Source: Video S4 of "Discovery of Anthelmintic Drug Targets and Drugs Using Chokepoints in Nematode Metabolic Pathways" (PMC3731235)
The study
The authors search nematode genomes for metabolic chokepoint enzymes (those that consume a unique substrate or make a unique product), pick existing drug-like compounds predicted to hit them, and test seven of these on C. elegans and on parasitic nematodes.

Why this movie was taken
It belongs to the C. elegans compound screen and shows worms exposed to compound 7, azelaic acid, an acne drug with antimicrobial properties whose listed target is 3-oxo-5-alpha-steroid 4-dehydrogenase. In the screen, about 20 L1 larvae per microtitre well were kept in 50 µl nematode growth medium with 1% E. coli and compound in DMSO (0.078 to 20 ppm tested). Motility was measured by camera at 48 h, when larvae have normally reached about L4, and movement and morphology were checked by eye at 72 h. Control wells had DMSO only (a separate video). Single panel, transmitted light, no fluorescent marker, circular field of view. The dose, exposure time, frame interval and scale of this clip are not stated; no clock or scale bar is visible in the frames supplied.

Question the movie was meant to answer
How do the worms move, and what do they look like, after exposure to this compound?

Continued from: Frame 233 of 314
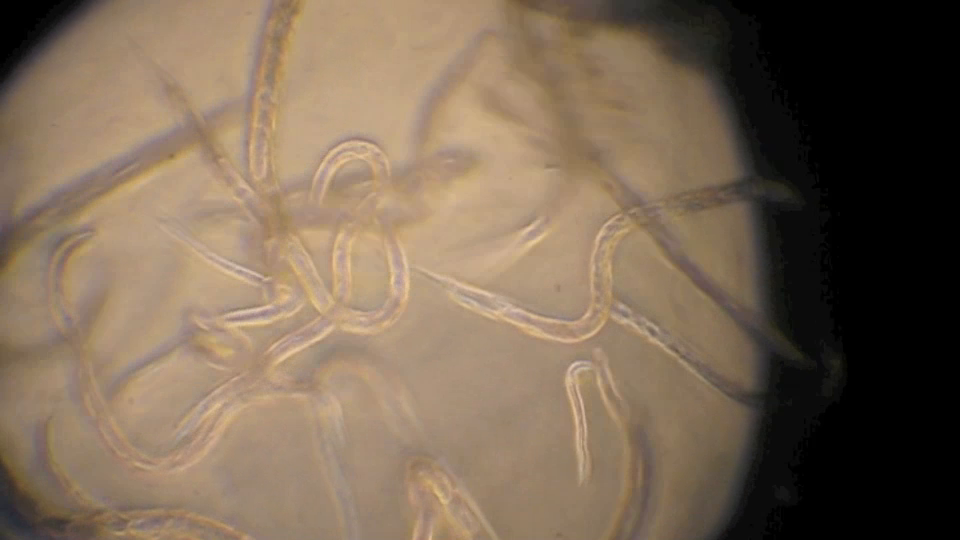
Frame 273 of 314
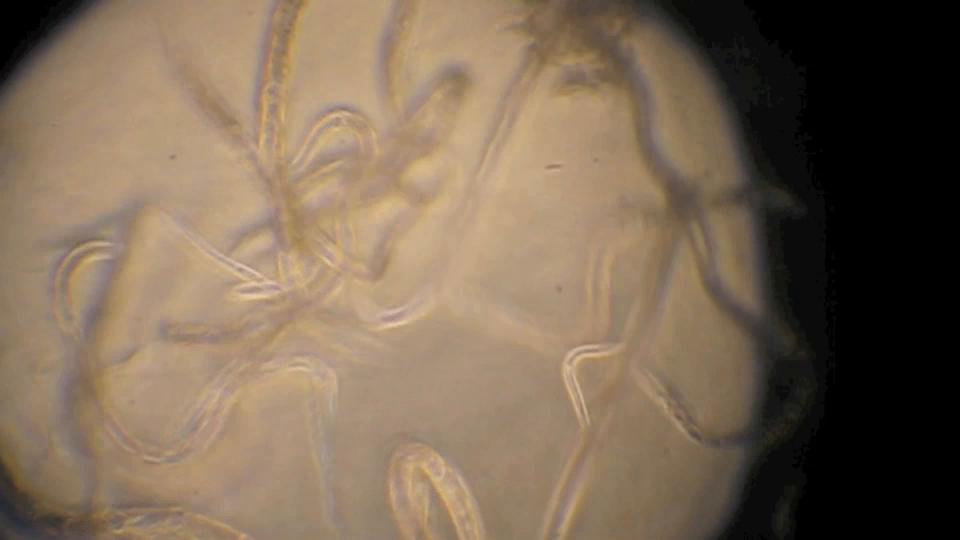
The quietest animals are now drawn in. The S-shaped worm, whose slender end points at the central worm, holds its posture almost throughout, then abruptly blurs and fades along most of its length. It has probably moved or been shoved out of focus by a body sweeping past, so this is not proof of its own muscle drive. The right-edge worm draws its slender end out from beneath that neighbour and curves the limb, so it can still bend.

The slender worm beside the central one shows clearer active bending. Its limb, continuous with a body coming from the tangle, folds its tip inward, then swings it outward over the S-shaped worm and bends the opposite way. The central worm mainly keeps its arched end. In the upper tangle and out of focus, another worm curls tightly, stays coiled for a while, then opens into a straight, blunt end, so this coil also is not locked. Beyond the clump, a nearly straight dark body develops several opposing bends, as a body-length motor wave would produce.

The dark worm at the left keeps making large strokes. The thick lower worm sweeps away from and back over the small hooked worm, whose hook tightens briefly and reopens to about a right angle while its other end kinks.

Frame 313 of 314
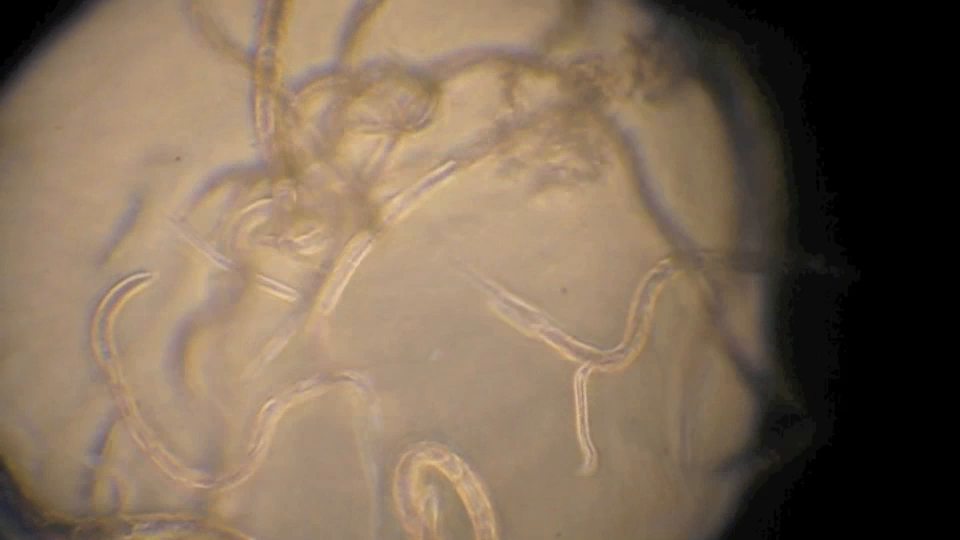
The S-shaped worm was displaced rather than activated: early on it returns to focus with almost the same double bend, some two to three body widths from where it lay, and keeps that shape to the end, only slightly more open, even as bodies sweep over it. That weakens the case for its own muscles causing the fade. Steady tone or elastic recoil could restore the shape, so quiescence and impairment remain possible. The small worm now lies under it; its hook persists where it overlaps the larger body, and only its free end stays clearly in view, kinked at the tip.

Other motor circuits remain active. The dark worm beyond the clump loses its opposing bends, becomes nearly straight, then bends again, as alternating muscle activity would produce. A long body between clump and tangle bows broadly, then straightens, while the clump spreads as neighbours push it. At the left, the dark worm keeps making strokes, and the long worm slowly opens its hooked end.

The clip ends with widespread vigorous bending and no obvious rupture. General paralysis is unsupported, but this clip alone cannot reveal dose effects, mild slowing or stunting.

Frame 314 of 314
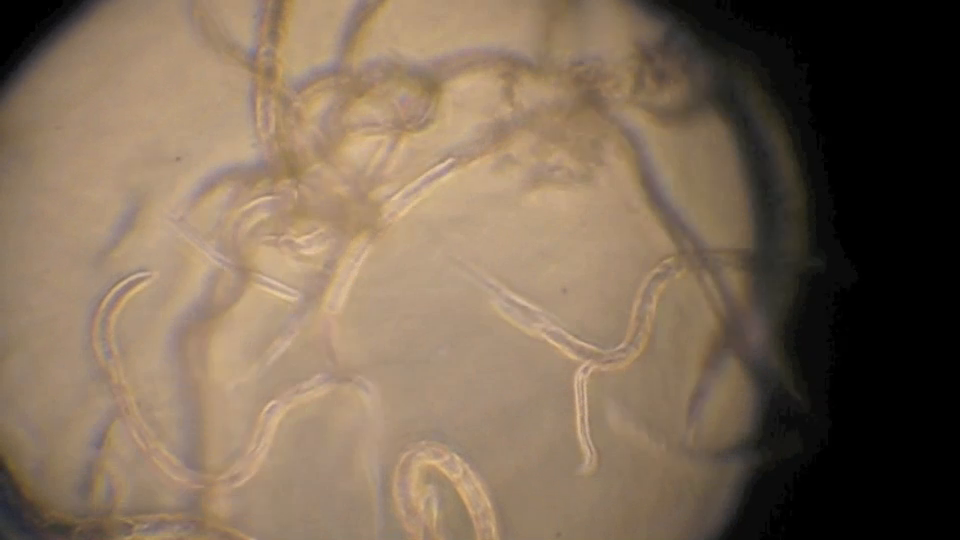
Neuromuscular drive continues to the last frame, mainly in worms outside the focal plane, probably in the liquid above the quieter ones. Across this single frame step, the dark worm at the left changes its lower body from a shallow bend to a nearly straight, downward reach, as expected when shortened muscles relax and their opponents pull. Beyond the clump, the dark worm keeps its slanting course, but a curved limb now shows near its lower end. That could be its own body folding back or a second worm swinging into focus, and one step cannot separate them.

The S-shaped worm, the small worm beneath it and the long worm at the left hold their postures. So brief an interval says nothing new about whether they are quiescent or impaired, and their outlines remain smooth and intact. The clip therefore closes as it ran: vigorous bending beside quiet animals, with neither attributable to azelaic acid from this clip alone.

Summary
Each *C. elegans* is a pressurised tube. Body-wall muscles shorten one side while the opposite side relaxes, and alternation along the body makes swimming waves. From frames 1 to 29, worms bend actively, and one reverses a U-shaped bend. An end curls tightly by frame 73 and reopens by frame 81, arguing against locked spasm. By frame 101 the central worm has opened its hook and swung that end outward; by frame 158 it holds opposite bends in different body regions. A worm out of the focal plane completes a large stroke reversal by frame 118. Repeated reversals near the lower edge (frames 207–226) and several opposing bends in one worm (by frame 273) support working alternation to the end. Other animals barely change: the S-shaped worm right of centre largely keeps its double bend, traceable out of focus from frame 12, until frame 314, despite being shoved, and a complete small worm near the lower edge slowly forms one bend (frames 18–182) and then keeps a hook. Bodies crowd around a probable bacterial clump, which they push and spread, so some movement is passive. Focused outlines remain smooth, without obvious rupture.

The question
The movie answers the question partly. These exposed worms move, many vigorously: bends form, release and reverse (frames 29, 81, 101, 118, 226 and 273), so general paralysis or sustained spasm is unsupported. Activity is uneven, and some worms hold posture for long stretches. Focused bodies look smooth and intact, with visible internal contents, and no gross damage is evident. The paper's DMSO control clip also mixes large and small worms, a clump and vigorous bending, so neither the size mix nor the crowding points to the compound. Its small worms undulate freely, unlike the hooked one here. Judged by how much of the worm-rich texture stayed the same after 15 frames, about 30% persisted here, 21% in the control and 70% in the compound 1 clip. Motion here is thus nearer the control, but one clip each, with debris, different focus and no stated frame interval, cannot establish mild slowing. Dose, exposure time and scale are unknown, so neither activity nor quietness can be attributed to azelaic acid, and its target is not tested.

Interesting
First, quiet and vigorous worms coexist. The small hooked worm is swung round by a neighbour (frames 224–235), yet its single bend of about 85–90° stays the same. A hockey-stick posture with one actively maintained bend is known from moulting sleep, or lethargus (PMC4099128), so it may be asleep before a moult; impairment or stiffness could also explain it. The S-shaped worm likewise regains nearly the same double bend after displacement (frames 273–313). I am confident of the persistence, not its cause. Touch stimulation, pharyngeal-pumping counts and staged controls would help.

Second, ends often bend while mid-bodies stay still, as in the central worm (frames 12–29) and the long worm at the left (frames 29–54). This could reflect separate head control, contact restraint or weak wave propagation. I am moderately sure of the pattern. Isolated worms could be tracked for curvature, with calcium imaging of muscle.

Third, the small worm is only about a third as long as the visible part of the S-shaped worm, while a stout body at the lower left has patchy internal compartments (frames 134, 158 and 226). The small worms could be offspring of adults, or slow growers; the compartments could be intestinal granules, germline, embryos or vacuoles. Small worms in the control make a compound-specific stunting less likely, but I have low confidence. Staging by gonad and vulva under high-resolution DIC, in DMSO-matched wells, would distinguish these.

